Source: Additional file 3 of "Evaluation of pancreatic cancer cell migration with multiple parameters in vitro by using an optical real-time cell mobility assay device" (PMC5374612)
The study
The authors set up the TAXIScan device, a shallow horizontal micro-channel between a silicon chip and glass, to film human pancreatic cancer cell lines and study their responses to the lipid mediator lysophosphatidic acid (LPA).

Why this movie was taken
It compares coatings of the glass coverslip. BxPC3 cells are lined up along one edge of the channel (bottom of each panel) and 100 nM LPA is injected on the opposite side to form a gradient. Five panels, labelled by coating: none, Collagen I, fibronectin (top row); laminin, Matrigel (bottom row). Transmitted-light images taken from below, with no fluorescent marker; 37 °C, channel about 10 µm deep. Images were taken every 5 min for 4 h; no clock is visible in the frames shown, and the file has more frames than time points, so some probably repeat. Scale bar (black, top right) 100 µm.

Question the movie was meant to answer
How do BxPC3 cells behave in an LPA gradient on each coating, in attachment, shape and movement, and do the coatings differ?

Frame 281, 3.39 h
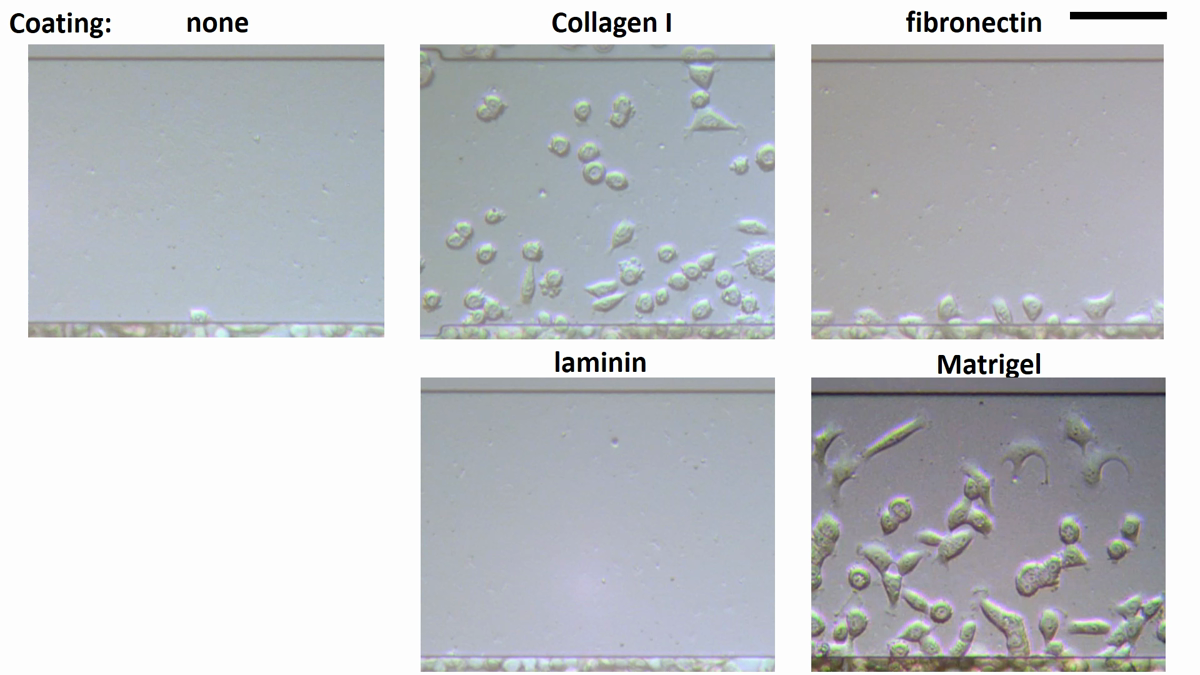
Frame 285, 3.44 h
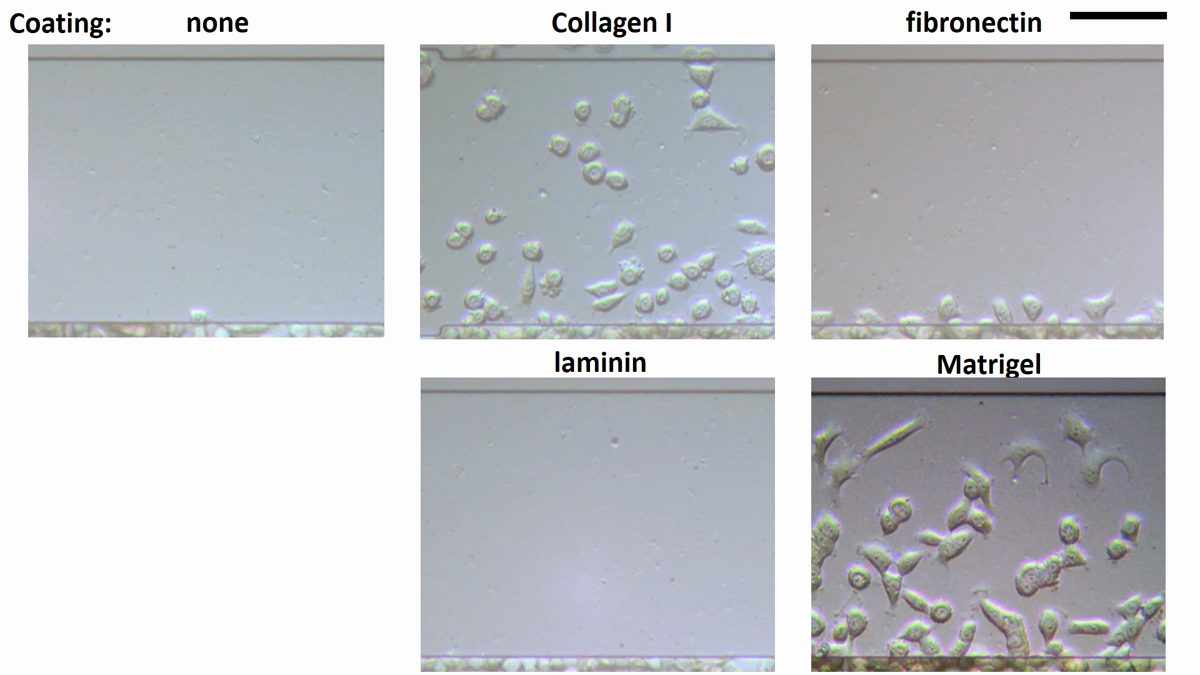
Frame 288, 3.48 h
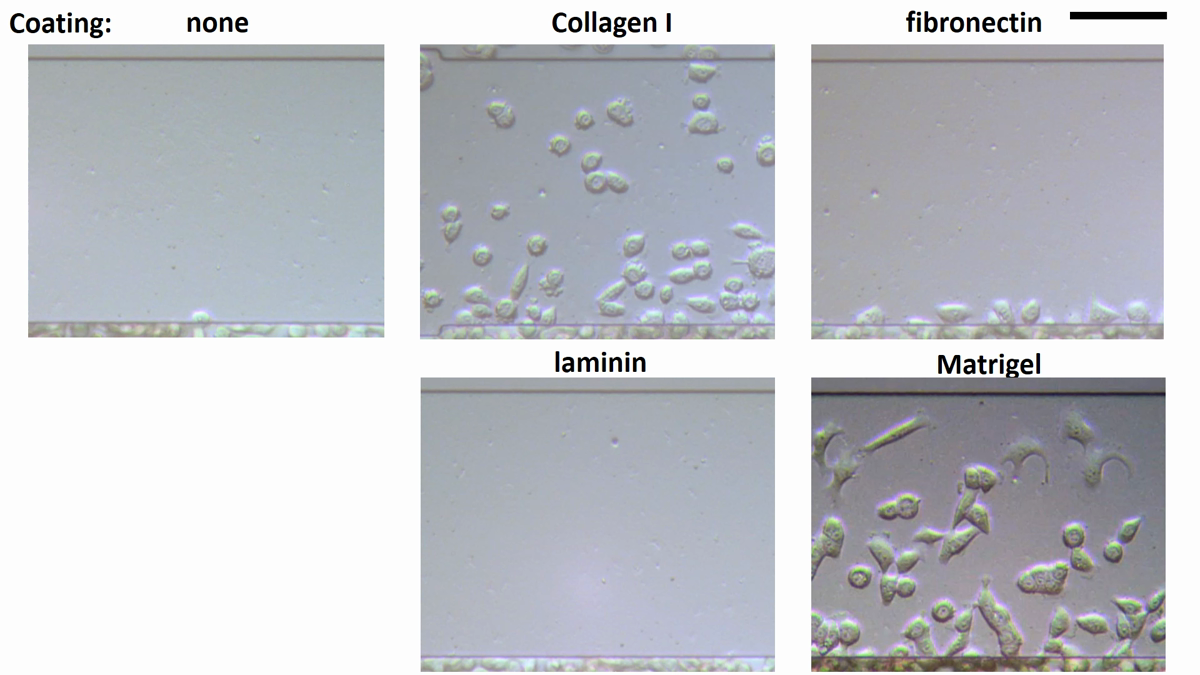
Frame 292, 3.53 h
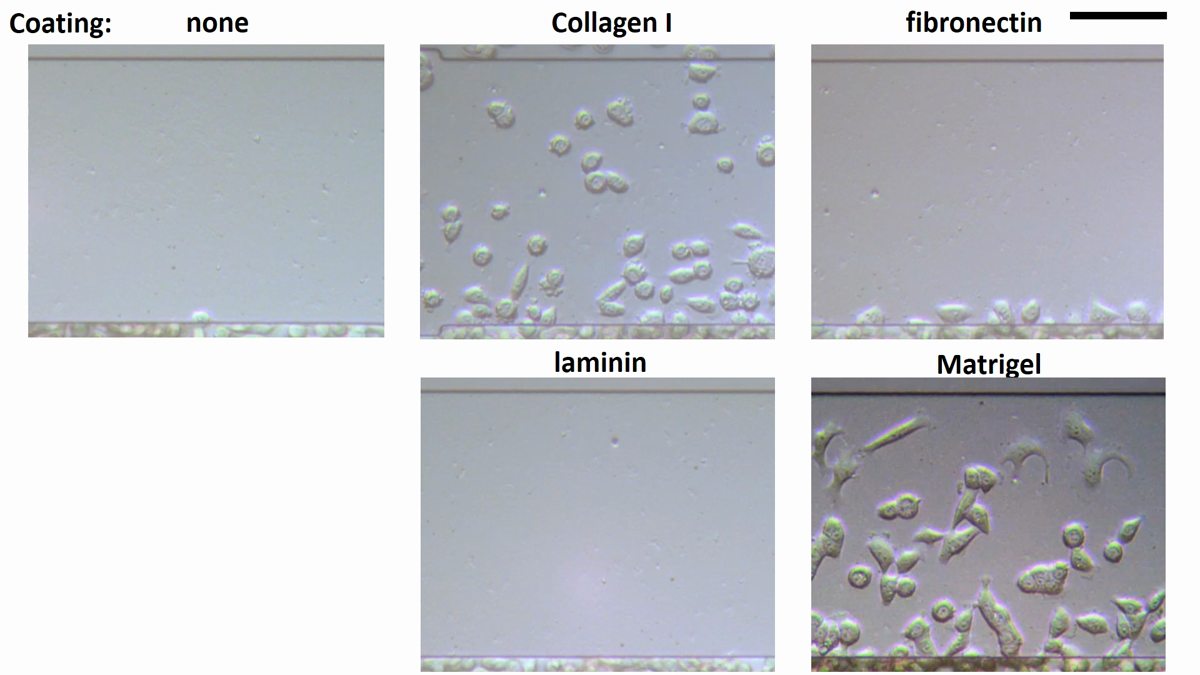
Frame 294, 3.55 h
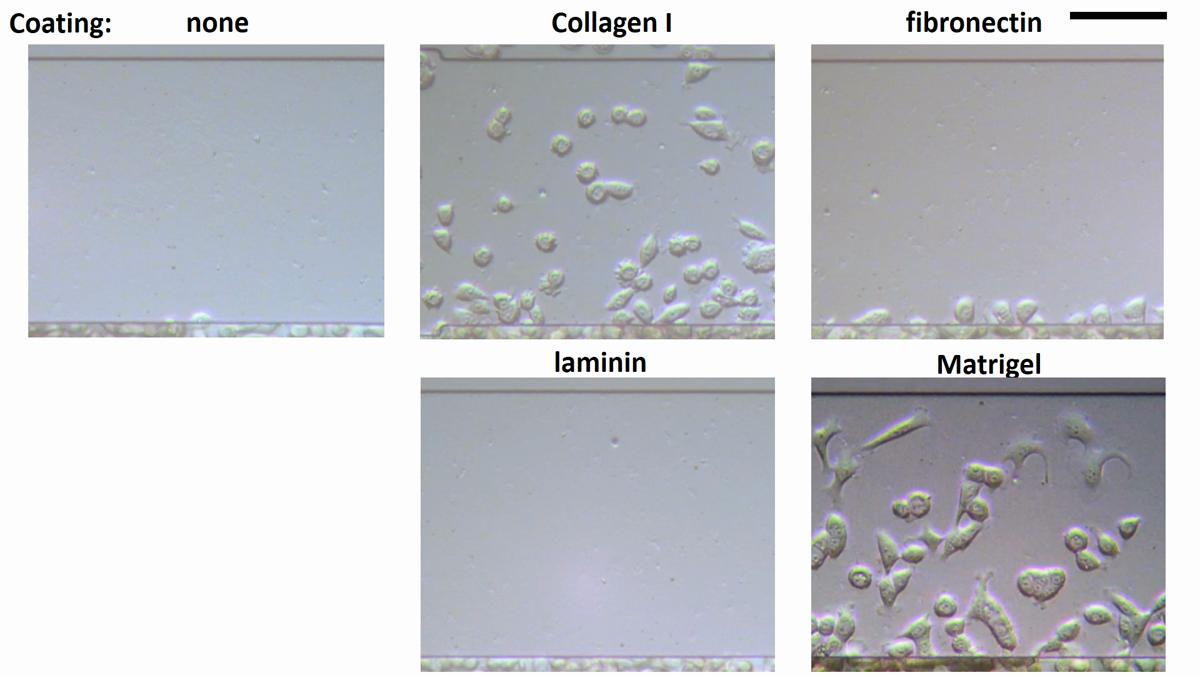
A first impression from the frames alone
Knobbly groups round into smooth masses with several nuclei and indistinct internal borders. Seen: the first group goes from a few touching cells (2.85-2.97 h) to a lobed body (3.20-3.39 h), then a smooth heart- or bean-shaped mass (3.55-4.00 h) with several nuclei visible. A second mass pulls in its LPA-facing extension and smooths at 3.65-4.00 h. Established: cadherin junctions plus cortical tension can round cell aggregates. LPA promotes cell-in-cell invasion (entosis) in other epithelial cells through G12/13 and Rho. Inference: compaction is simplest, but entosis or fusion would also hide internal borders and cannot be excluded in transmitted light. This is a change of behaviour in cells that had earlier entered and separated.

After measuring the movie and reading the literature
Small groups of cancer cells pull together tightly
Late in the movie, two small groups of pancreatic cancer cells draw into rounded, smooth-edged clumps; in one of them all four cells can still be counted, and no cell is seen entering or fusing with another.

Late in this movie two groups of BxPC3 cells on Matrigel end as rounded, smooth-edged masses: 2 of the 2 groups the first reader named. They were picked because they rounded. At least one chain of cells in the same panel stays stretched, and a collagen I group stays knobbly, so this is not what every touching group does. No label, E-cadherin block, ROCK inhibitor or matched no-LPA control exists here, so the cause is untested.

The panel has 49 distinct images 5 min apart; the last is held from frame 307 to the end. The apparent stability from 3.71 to 4.00 h is one repeated picture.

The first mass can be traced. Two cells are flush by about 175 min, two more have joined by about 210 min, and a fifth touches and leaves. It is lobed at 215-225 min and smooth from 230 min, with four nuclei side by side for four traced cells. It was already as convex at 210 min (solidity 0.95) as at the end (0.94-0.96), so it alternates between rounded and lobed states. The second mass pulls in its LPA-facing extension between 230 and 235 min; circularity rises from 0.63 to 0.77, but its area grows from 1423 to 1705 um2. Rounding is supported; shrinkage is not. Lines between cell bodies remain visible in it, against the claim of indistinct borders.

The simplest account is cohesion and rounding of touching epithelial cells. One cluster in Additional file 4, on collagen with 1 nM LPA, rounds, stretches and rounds again; that is 1 of 3 other movies. BxPC3 aggregation is known to need calcium and E-cadherin, and epithelial pancreatic cancer spheres become smooth. That the same molecules act here is inference.

Entosis must be considered because BxPC3 do it in adherent culture and LPA is linked to it in ovarian cancer cells. Neither mass shows a clear enclosed cell, vacuole or crescent nucleus. In the first, no nucleus is missing; the second has overlapping cells earlier and was not traced, so entosis is not excluded there. Counting nuclei cannot exclude fusion.

The paper's text has none of the words searched for clusters, contact, cadherin, fusion or entosis, and Figs 1, 2 and 5 follow single cells. What is unreported is a minor, expected behaviour of an epithelial line. An LPA role cannot be judged, since few cells enter at zero LPA.

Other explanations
1. Entosis or other cell-in-cell entry (about 8%). For: BxPC3 do it in adherent culture, total entotic index 4.0% (PMC12524069); LPA-linked in ovarian cancer cells (PMC10091871); mass 2 has overlapping cells at t37-t39 and was not traced. Against: 0 of 2 masses shows a clear enclosed cell, vacuole or crescent nucleus; mass 1 keeps 4 of 4 nuclei side by side. Not excluded in mass 2.
2. Fusion (about 4%). For: faint borders in mass 1; a nucleus count does not argue against a syncytium. Against: cell-like domains around nuclei, lines in mass 2. Needs a membrane label.
3. Artefact (about 3%). For: held last frame, compression, small number of images. Against: shape changes across distinct images t44-t48 while neighbours stay sharp.
4. Partial detachment or mitotic rounding (about 5%, may contribute). For: rounding is fast, and mass 2 changes between two images. Against: nuclei stay as clear discs. The record ends too soon to see division or re-spreading.

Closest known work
Nearest: PMC10690954 (opened in passages): time-lapse of pancreatic cancer spheres; most epithelial lines first lose area, then surface cells join into a smooth surface. Same visible outcome; differs in low-attachment plates, many cells, imaging over 60 h. The passages read do not name BxPC3. 
PMC2363682 (opened in passages): BxPC3 aggregation is calcium- and E-cadherin-dependent in suspension. Same line and cohesion; no time-lapse of attached groups. 
PMC12524069 (opened in passages): BxPC3 entosis in adherent culture; cell-in-cell, not side by side. 
PMC10091871 (opened in passages): LPA and entosis in ovarian cancer cells. 
PMC7331713 (opened in passages): LPA reduces aggregation in ovarian cancer, the opposite direction. 
PMC9520027 (abstract only): LPA promotes junction organisation in mammary epithelial cells. 
PMC5505699 (opened, only its reference list matched): mitotic entosis. 
Left as new: only that small attached BxPC3 groups round within minutes in this chamber, in 2 named groups plus 1 in file 4.

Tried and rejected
A texture mask merged whole chains of cells and was dropped. Gradient masks still merged the masses with neighbours at t43-t44, so no rise from lobed to smooth is claimed for mass 1. Area as evidence for compaction was rejected: mass 1 falls slightly within outline error, mass 2 rises. Line profiles lacked a single-cell control and are not used as proof. Frame-change detection in file 5 found only 16 changes at the threshold used, so its frames follow the main movie's timing and its negative result is weak.

